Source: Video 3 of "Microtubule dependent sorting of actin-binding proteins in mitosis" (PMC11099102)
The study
The authors film mitosis in large multinucleate cells of a Septase-null (SepA-null) mutant of Dictyostelium discoideum, which lacks a serine-threonine kinase. These cells stay spread on glass during mitosis instead of rounding up, so protein patterns on the substrate-attached surface can be viewed in one plane. The authors ask how actin-associated proteins are arranged relative to the microtubule system.

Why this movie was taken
It follows one multinucleate SepA-null cell with four centrosomes during mitosis. The cell expresses GFP-ForBΔDAD (green; Formin B, an actin-polymerizing protein, without its auto-inhibitory domain) and RFP-α-tubulin (red; microtubules, which radiate as asters from the centrosomes). Cells were overlaid with a thin agarose sheet and imaged by confocal microscopy; unless otherwise stated, the paper shows average projections of z-planes. Panels, left to right: merge, Formin B, alpha-tubulin, bright-field. The printed clock runs from 0 to about 375 s. Scale bar 10 µm.

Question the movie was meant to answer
Where is Formin B in the cell over this period, and how, if at all, does its distribution relate to the positions of the centrosomes and their microtubules over time?

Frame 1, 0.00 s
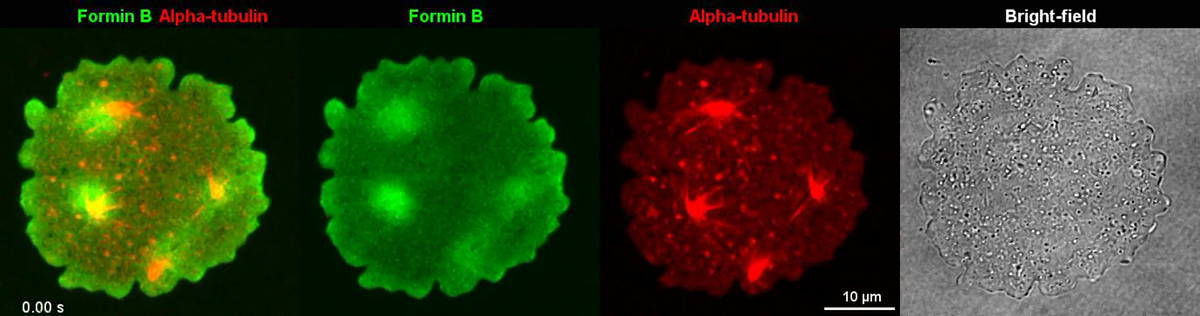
This is one large multinucleate Dictyostelium cell in mitosis, with four centrosomes sharing a single cytoplasm and cortex. Centrosomes organise microtubules into asters. Formins nucleate actin filaments and speed their elongation, building unbranched filaments. The Formin B construct lacks its auto-inhibitory domain, so it probably reports where the open protein is recruited rather than how much actin is made there. In dividing cells generally, asters help pattern the cortex, separating polar zones from the zones where furrows form. Because the SepA-null cell stays flat, the experiment can ask whether each centrosome specifies its own Formin B domain, and whether that domain follows it.

At the start, all four asters are compact, with short microtubules, and no spindle is evident between them, so I can't assign pole pairs or an exact stage. Formin B is already unevenly distributed: two dense, diffuse clouds, several micrometres wide, accompany the two left-hand asters, while the other two have only faint, broad enrichment. The clouds extend beyond the microtubules, and the upper one is centred to one side of its aster, which argues against simple binding along microtubules. Formin B also marks the lobed cell margin, while the cell's middle, away from the asters, is depleted. One frame can't show whether the clouds are growing, fading or moving.

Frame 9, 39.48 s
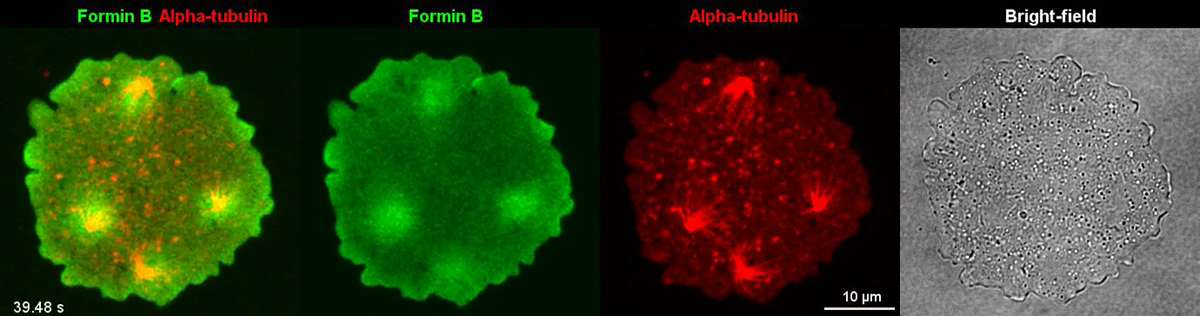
Each of the four centrosomes now has its own Formin B domain, and the domains follow the asters as they shift. The upper aster travels several micrometres toward the nearby margin. Its off-centre Formin B cloud still trails behind it at 19.74 s, then lies largely beneath the aster by 39.48 s, fainter than before. The lower-left cloud moves with its aster too, becoming less dense. Meanwhile, the faint enrichment around the right and bottom asters resolves into two separate patches.

The asters move in different directions, so drift of the whole cell can't explain this matching. The lag suggests that the aster leads and Formin B re-forms around it, probably by release at the old site and recruitment at the new one, although sliding of an existing patch is also possible at this sampling. Microtubules now splay more widely, especially from the upper aster, yet Formin B stays diffuse rather than tracing them, supporting an indirect, perhaps diffusible or cortical, cue.

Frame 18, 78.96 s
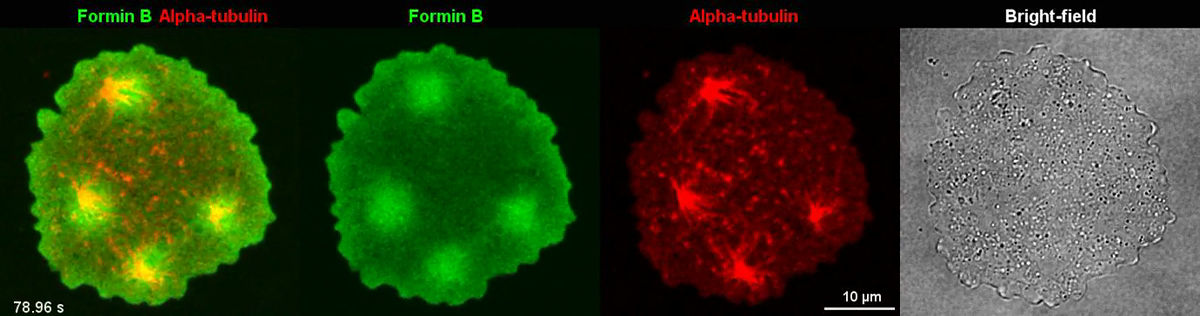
The asters keep moving independently, and all four Formin B domains persist as discrete patches. The bottom and right ones become rounder and more clearly set off from the depleted cell interior. The upper and lower-left asters each shift only 1-2 µm by 59.22 s, with their patches within about 1 µm, then about 2.5 µm more by 78.96 s. After this faster step their Formin B patches are again offset to the rear, by about 2.5 and 1.5 µm. The right aster does the reverse: it moves about 2 µm by 59.22 s and then nearly stops, and its patch stays within about 1 µm. Two asters repeating the lag strengthen the idea that the asters lead and Formin B catches up over tens of seconds.

The microtubules of the upper aster now sweep mainly back over the trailing patch. This could mean that cortical motors such as dynein pull the centrosome forward while other microtubules drag behind, though no motor is labelled. It also leaves a simpler possibility: the patch may track where most astral microtubules lie rather than the centrosome itself. Formin B still doesn't outline individual microtubules. The marginal pool remains, so the cell keeps a separate edge population.

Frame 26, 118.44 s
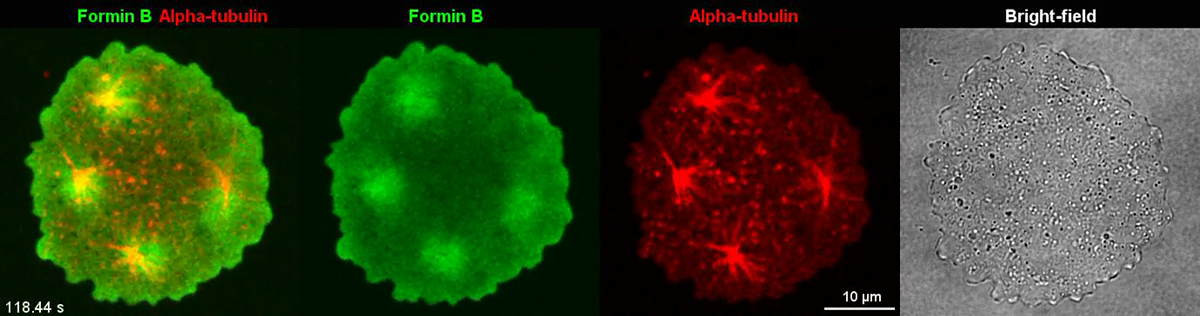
The right aster, whose Formin B patch stayed within about 1 µm while it was slow, now supplies the missing test. It shifts little by 98.70 s, then moves 3-4 µm along the margin by 118.44 s, and its patch, now fainter, is left about 3 µm behind. Speed therefore seems to matter: Formin B probably needs tens of seconds to be released and recruited again when its aster moves quickly.

The upper aster gives the converse. It shifts about 1 µm per step, and its patch, more than 2 µm behind at 98.70 s, lies within about 1 µm by 118.44 s, so slowing goes with re-centring. The bottom aster turns inward and sideways, and its patch, previously on the interior side, now lies on the new trailing side. The left patch stays about 1 µm behind its aster.

The bottom aster sends microtubules well to the side with little Formin B, and the left aster extends a Formin B-poor bundle forward, toward the margin. Both weaken my suggestion that patches simply track microtubule density. The forward bundle would suit cortical pulling, but force isn't shown. The marginal pool and depleted interior persist.

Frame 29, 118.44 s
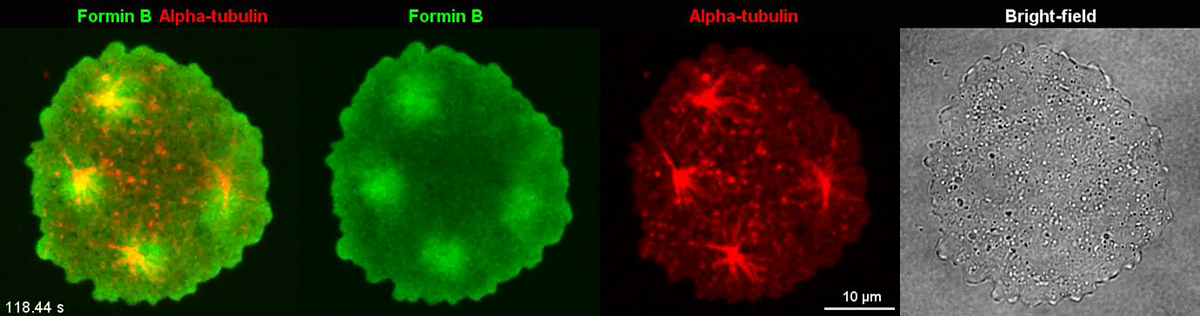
No biological time passes here: the clock stays at 118.44 s, and the four asters, their Formin B patches and the cell margin are the same as before. This is one recorded time point shown again, so it doesn't show that the centrosomes have paused or that the patches are stable.

The lag idea therefore stands where it was. At this moment the right and bottom patches are clearly offset from their asters, while the upper and left ones lie within about 1 µm. If Formin B is released and recruited again around each centrosome, the offset patches should re-centre once their asters slow, and fade where the asters have left. If they stay displaced, a persistent cortical domain only loosely tied to the centrosome would become more likely.

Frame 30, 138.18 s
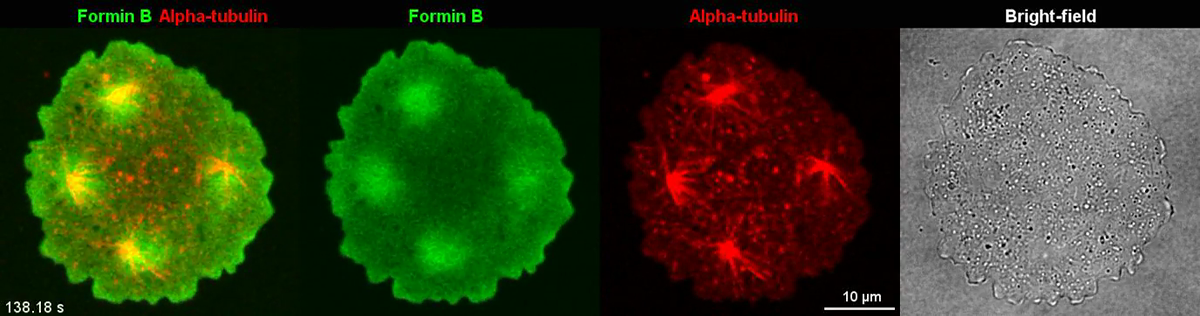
The right aster's Formin B domain is catching up with its centrosome, as expected if Formin B is released and recruited again. At 118.44 s the patch sat about 3 µm behind; by 138.18 s the aster has moved another 2-3 µm along the margin, yet the gap has narrowed to roughly 1-2 µm. The site it left has dimmed, and the patch is weak and diffuse, as expected for a domain still being rebuilt, though sliding isn't excluded. Re-centring therefore doesn't require the aster to stop, as I had assumed.

The upper aster shifts sideways by 1-2 µm and its patch lies just to its interior side. The bottom aster moves only about 1 µm, but its patch remains about 2 µm to one side, so slow movement alone doesn't guarantee re-centring within 20 s.

The left aster now fans most microtubules inward, a shape that suits pulling toward the margin, while its Formin B spreads as a broad cloud rather than along the individual bundles.

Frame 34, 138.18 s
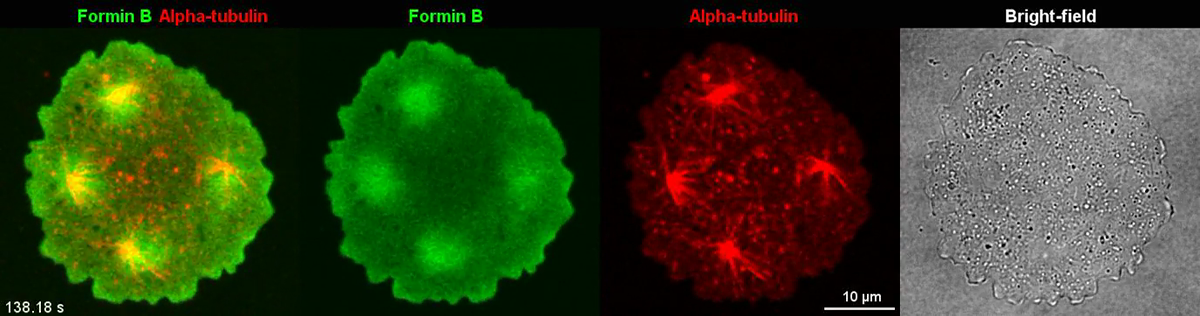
No biological time passes here. The clock stays at 138.18 s, and the four asters, their Formin B domains and the lobed margin are the same as before, so this is one recorded time point held on screen. It doesn't show that the centrosomes have paused or that the Formin B domains have stabilised.

The release-and-recruitment idea is therefore neither strengthened nor weakened. The bottom aster remains its most useful test, because its compact Formin B patch still lies about 2 µm to one side although the centrosome has recently moved little. If Formin B is continually recruited around the centrosome, this patch should re-centre over the next tens of seconds. If it stays displaced while the aster remains slow, a longer-lived cortical domain or an asymmetric cue from the aster would become more likely.

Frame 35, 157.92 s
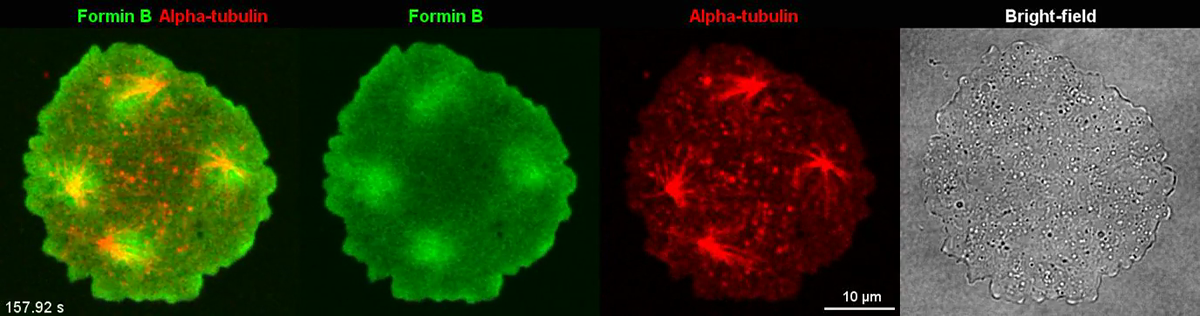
The right and left asters barely move (about 1 µm or less), and their Formin B domains settle near them. The right centrosome nearly stops, and its patch, previously weak and about 2 µm behind, moves to within about 1.5 µm and becomes denser and more compact. Denser accumulation around a pausing aster favours recruitment there over an old patch simply sliding in, and fits the prediction that slowing allows re-centring, though it is only partial so far.

The upper aster instead moves 4-5 µm along the margin. Its Formin B fades and stretches toward the new site, with most still near the old one, suggesting simultaneous loss and rebuilding.

The bottom aster resumes moving, about 3 µm sideways, so it no longer tests whether a patch re-centres at rest. Its patch does follow, but by only about 1.3 µm, to roughly where the aster was 20 s earlier, which leaves it more than 3 µm behind but weakens the idea of a fixed cortical domain. Microtubules trail back over both lagging patches, so a cue delivered along them remains possible.

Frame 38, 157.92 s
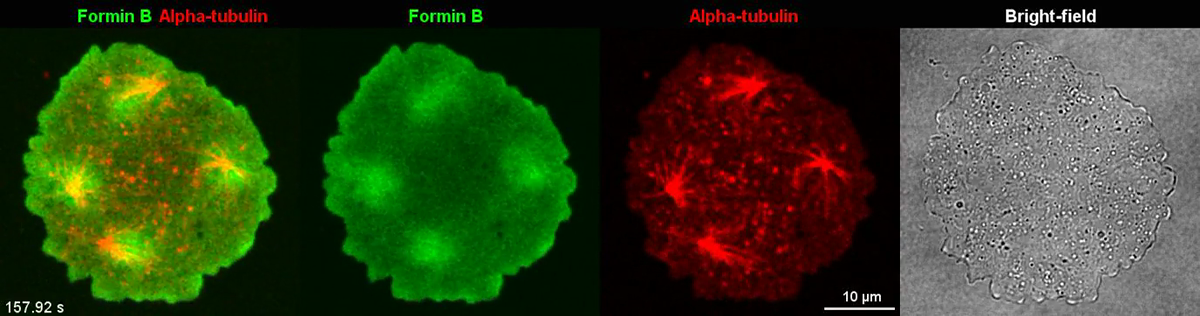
No biological time passes here. The clock stays at 157.92 s, and the four asters, their Formin B domains and the lobed margin are unchanged, so this adds no evidence that the right and left centrosomes are still paused or that their domains are stable.

The held time point does show one useful relationship. The right aster's longest microtubules reach roughly 7-8 µm toward the cell interior and along the cell, well beyond its compact Formin B patch, and Formin B doesn't collect at their far ends. That argues against simple delivery to microtubule tips. If microtubules do carry the cue, it probably acts mainly near the centrosome.

The upper and bottom asters, whose patches still trail, remain the next test. If recruitment follows the centrosome, Formin B should fade at their old sites and build up around the new ones.

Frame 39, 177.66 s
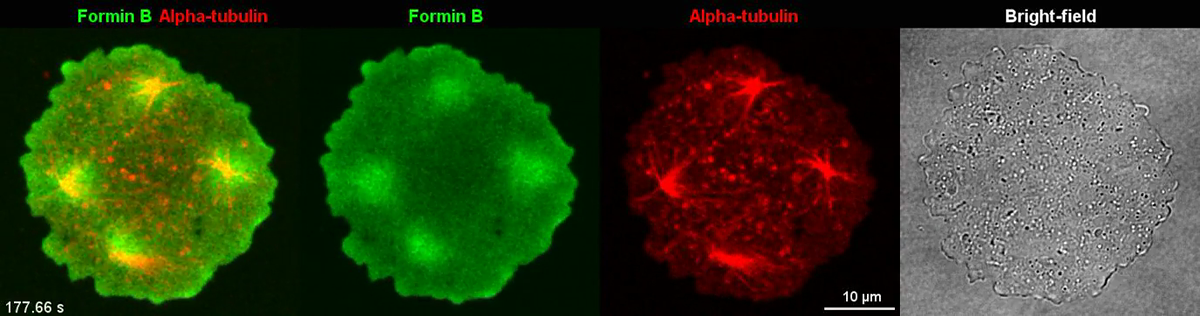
The upper aster gives the clearest re-centring so far. Its centrosome stays nearly in place, while its Formin B domain, stretched back toward the old site, becomes a round patch within about 1 µm of the centrosome. The abandoned site dims. This is what release and fresh recruitment predict, and it takes 20 s or less once movement stops, although sliding can't be excluded. The aster also splays more evenly instead of sweeping back, so centrosome position and microtubule geometry change together here.

The bottom aster separates them better. It reverses, running 3-4 µm back the way it came and toward the margin, passing its own patch. The patch stays dense and shifts only about 1 µm, so it now lies 2-3 µm to the interior, on the new trailing side. The aster's microtubules run mostly along the margin, beyond the patch, again arguing that Formin B doesn't simply follow microtubule density.

The right patch is now nearly centred. The left aster edges marginward, its inward fan again suggesting pulling from the cortex, with Formin B slightly behind.

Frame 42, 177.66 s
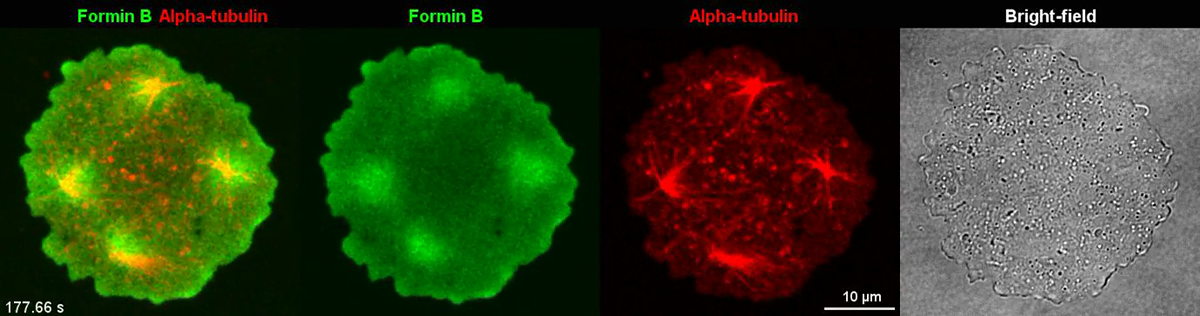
No biological time passes here. The clock stays at 177.66 s, and the four asters, their Formin B domains and the cell margin are unchanged, so this adds no evidence that the upper centrosome remains stationary or that its newly centred domain is stable.

The held time point does show how the shared cytoplasm is divided. The centrosomes sit around the cell's periphery, roughly 14-19 µm from their neighbours, each with a separate Formin B domain several micrometres wide and lower Formin B between them. One continuous cytoplasm can therefore hold four discrete domains, which suggests that the cue is short-ranged or quickly inactivated away from each centrosome.

The bottom aster remains the open test: its compact patch lies about 2 µm to the interior side. If recruitment follows the centrosome, Formin B should build up on the marginward side while the interior side dims.

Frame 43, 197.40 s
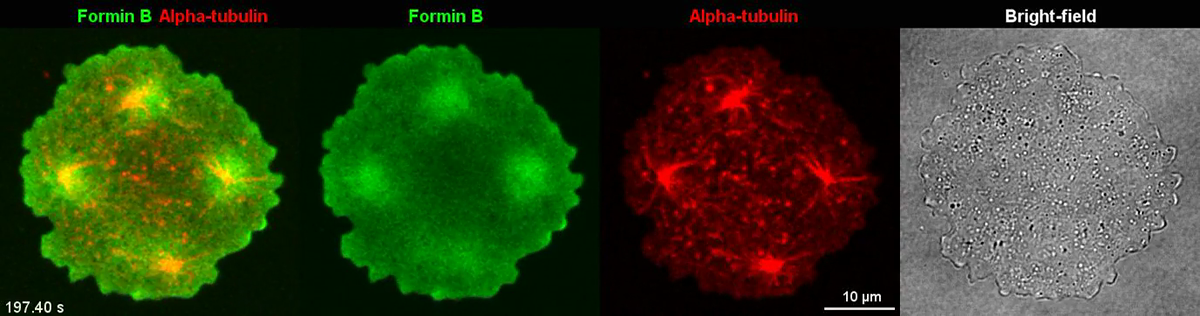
The bottom aster gives the strongest evidence yet that Formin B is released rather than carried along. Its centrosome runs about 5 µm along the margin, one of the fastest steps so far, and the compact patch it leaves dissolves within 20 s. Only a faint, broad haze remains between the old and new positions, with no dense domain yet at the new site. A sliding patch should have stayed compact, so release followed by slower recruitment fits better. My marginward test was overtaken by this run.

The left and right asters move only about 1-1.5 µm, and their Formin B domains are now nearly centred and well defined. The right one stays round although its microtubules include a bundle reaching to the margin, so Formin B again ignores individual microtubules.

The upper aster, re-centred a moment ago, moves about 3 µm sideways and inward, leaving its patch about 2 µm behind. Centring is therefore temporary, apparently maintained only while the centrosome is slow.

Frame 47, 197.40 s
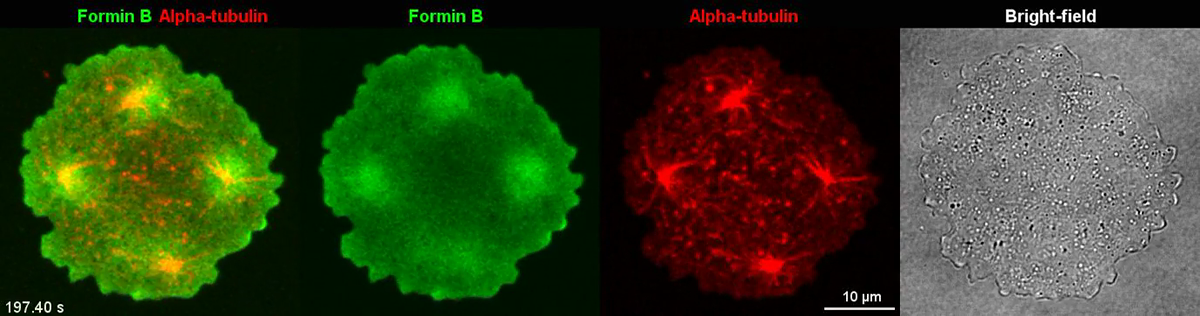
No biological time passes here. The clock stays at 197.40 s, and the four asters, their Formin B domains and the lobed margin are unchanged, so this adds no evidence that the left and right domains are stable.

The held time point does show that tubulin alone isn't enough to gather Formin B. The bottom aster is as dense in microtubules as its neighbours but has only a faint haze of Formin B, and the scattered tubulin spots across the cell interior lie where Formin B is lowest. This also argues against the other domains being tubulin signal leaking into the Formin B channel. A centrosome probably has to stay near one place for some time before its cue builds a dense domain.

The bottom aster is therefore the next test. If it slows, a compact Formin B domain should assemble around it within tens of seconds.

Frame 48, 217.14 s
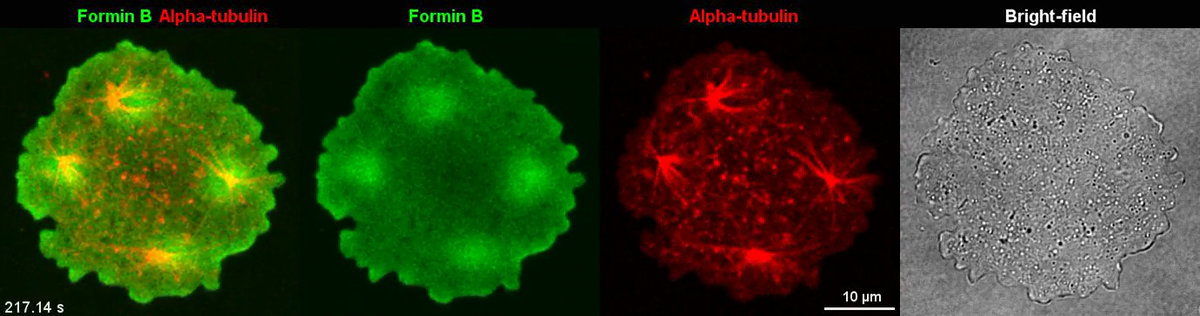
The bottom aster passes the test I set. After its 5 µm run its centrosome slows and turns back, moving about 2 µm the other way along the margin, and the faint haze condenses into a distinct Formin B domain. The domain lies 2-3 µm behind the centrosome, within about 2 µm of where the centrosome sat 20 s earlier. Because the old patch had dissolved, this is best explained by new recruitment, which probably takes about 20 s and so records a slightly outdated centrosome position. The aster's longest bundle runs roughly 10 µm in its new direction of travel without gathering Formin B along it.

The upper aster moves another 3 µm. Its patch follows but stays about 3 µm behind, filling the space between splayed microtubule bundles rather than coating them. That suits a diffusible or cortical cue within the aster.

The right aster shifts only about 1 µm and keeps its domain nearly centred. The left aster shifts about 2 µm, and its Formin B, no weaker than before, trails by about 1 µm and spreads toward the margin.

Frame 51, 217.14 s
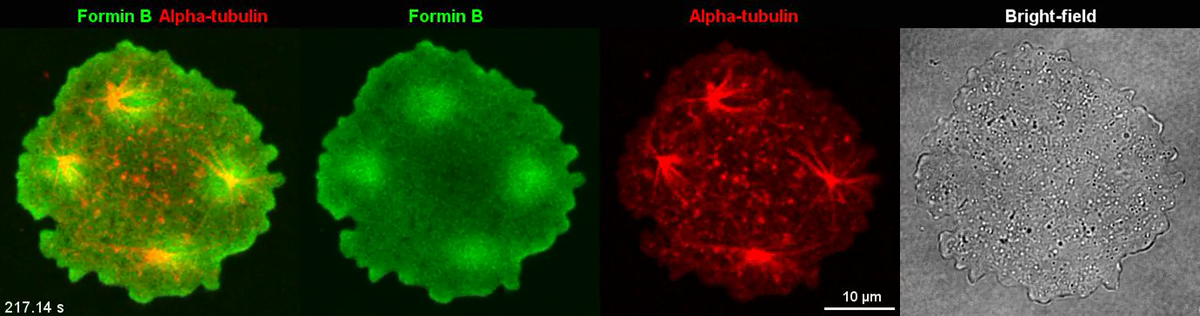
No biological time passes here. The clock stays at 217.14 s, and the four asters, their Formin B domains and the lobed margin are unchanged, so this adds no evidence that the bottom aster's newly built domain is growing or stable.

The held time point does help separate centrosome history from microtubule geometry. The bottom aster sends long microtubules both ways along the margin, roughly 8-11 µm on each side, yet its Formin B lies only near the centrosome and is displaced toward the side it came from. Microtubule reach alone would predict a more even or elongated domain, so the offset more likely reflects where the centrosome recently was.

The left and right domains, around slower asters, lie almost centred, while the upper one still trails. If recruitment follows the centrosome, the upper and bottom domains should centre once their asters slow further.

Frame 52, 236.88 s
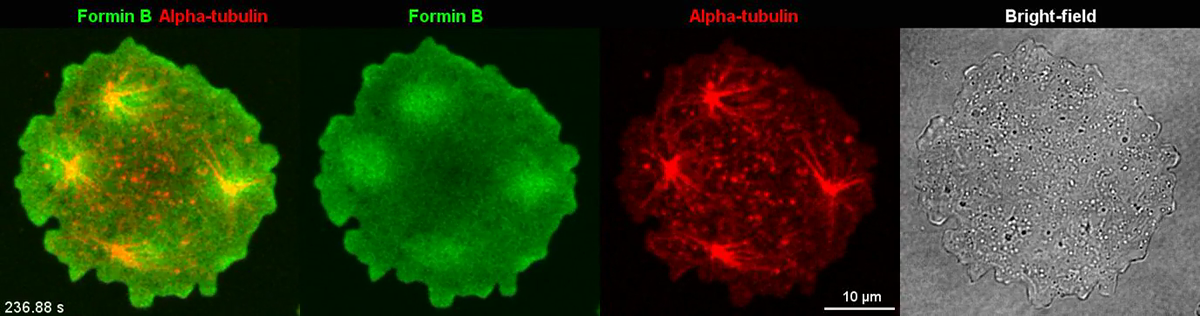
The upper aster now passes the centring test. Its centrosome shifts less than 1 µm, and its Formin B patch closes from about 3 µm behind to roughly 1.5 µm, consistent with recruitment catching up once the centrosome slows.

The bottom aster does the opposite. It speeds up again, covering about 5 µm along the margin, and its newly built domain fades and spreads into a broad haze, centred 3-4 µm behind. A second loss during a fast step supports a turnover of tens of seconds. The centrosome moves in the direction in which its long bundle pointed 20 s earlier, while microtubules now fan out behind it. This suits pulling along the leading bundle, perhaps by cortical dynein. Pushing on the trailing microtubules fits equally well, and it helps drive comet-like arrays in interphase Dictyostelium cells with impaired dynein [PMC5946106].

The left and right asters move only about 1 µm. The left domain becomes broader and fainter although its centrosome is slow, while the right one remains nearly centred, so slow asters don't all keep equally compact domains.

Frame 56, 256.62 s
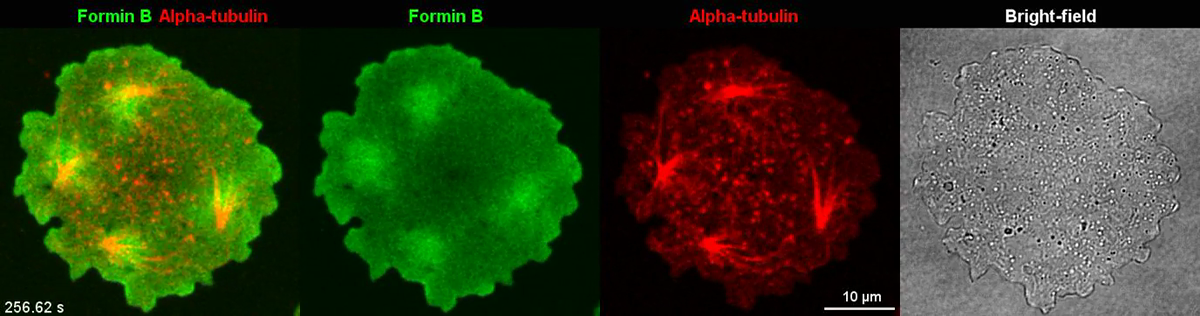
The right aster, nearly still for a while, runs 4-5 µm along the margin, and its Formin B domain loses its centring. The patch follows only partway and lies about 3 µm behind, between the old and new positions, without fading or broadening. The run goes the way a faint microtubule strand pointed 20 s earlier, while the two thick bundles swing back into a trailing V. Traction on a few leading microtubules would give this shape, but so would pushing on the thick trailing bundles, and no motor is labelled. Formin B doesn't coat the V's arms.

The bottom aster does the reverse: it slows to under 2 µm, and its haze condenses again into a compact domain 2-3 µm behind. This second loss and rebuilding at one centrosome strongly favours reversible recruitment over a fixed domain.

The upper aster moves about 3 µm along the margin, leaving its patch, no less dense, about 2 µm behind on the interior side, so like the right one it shows that movement doesn't always dilute a domain within 20 s. The left aster edges marginward, with its Formin B 1-2 µm to one side along the margin.

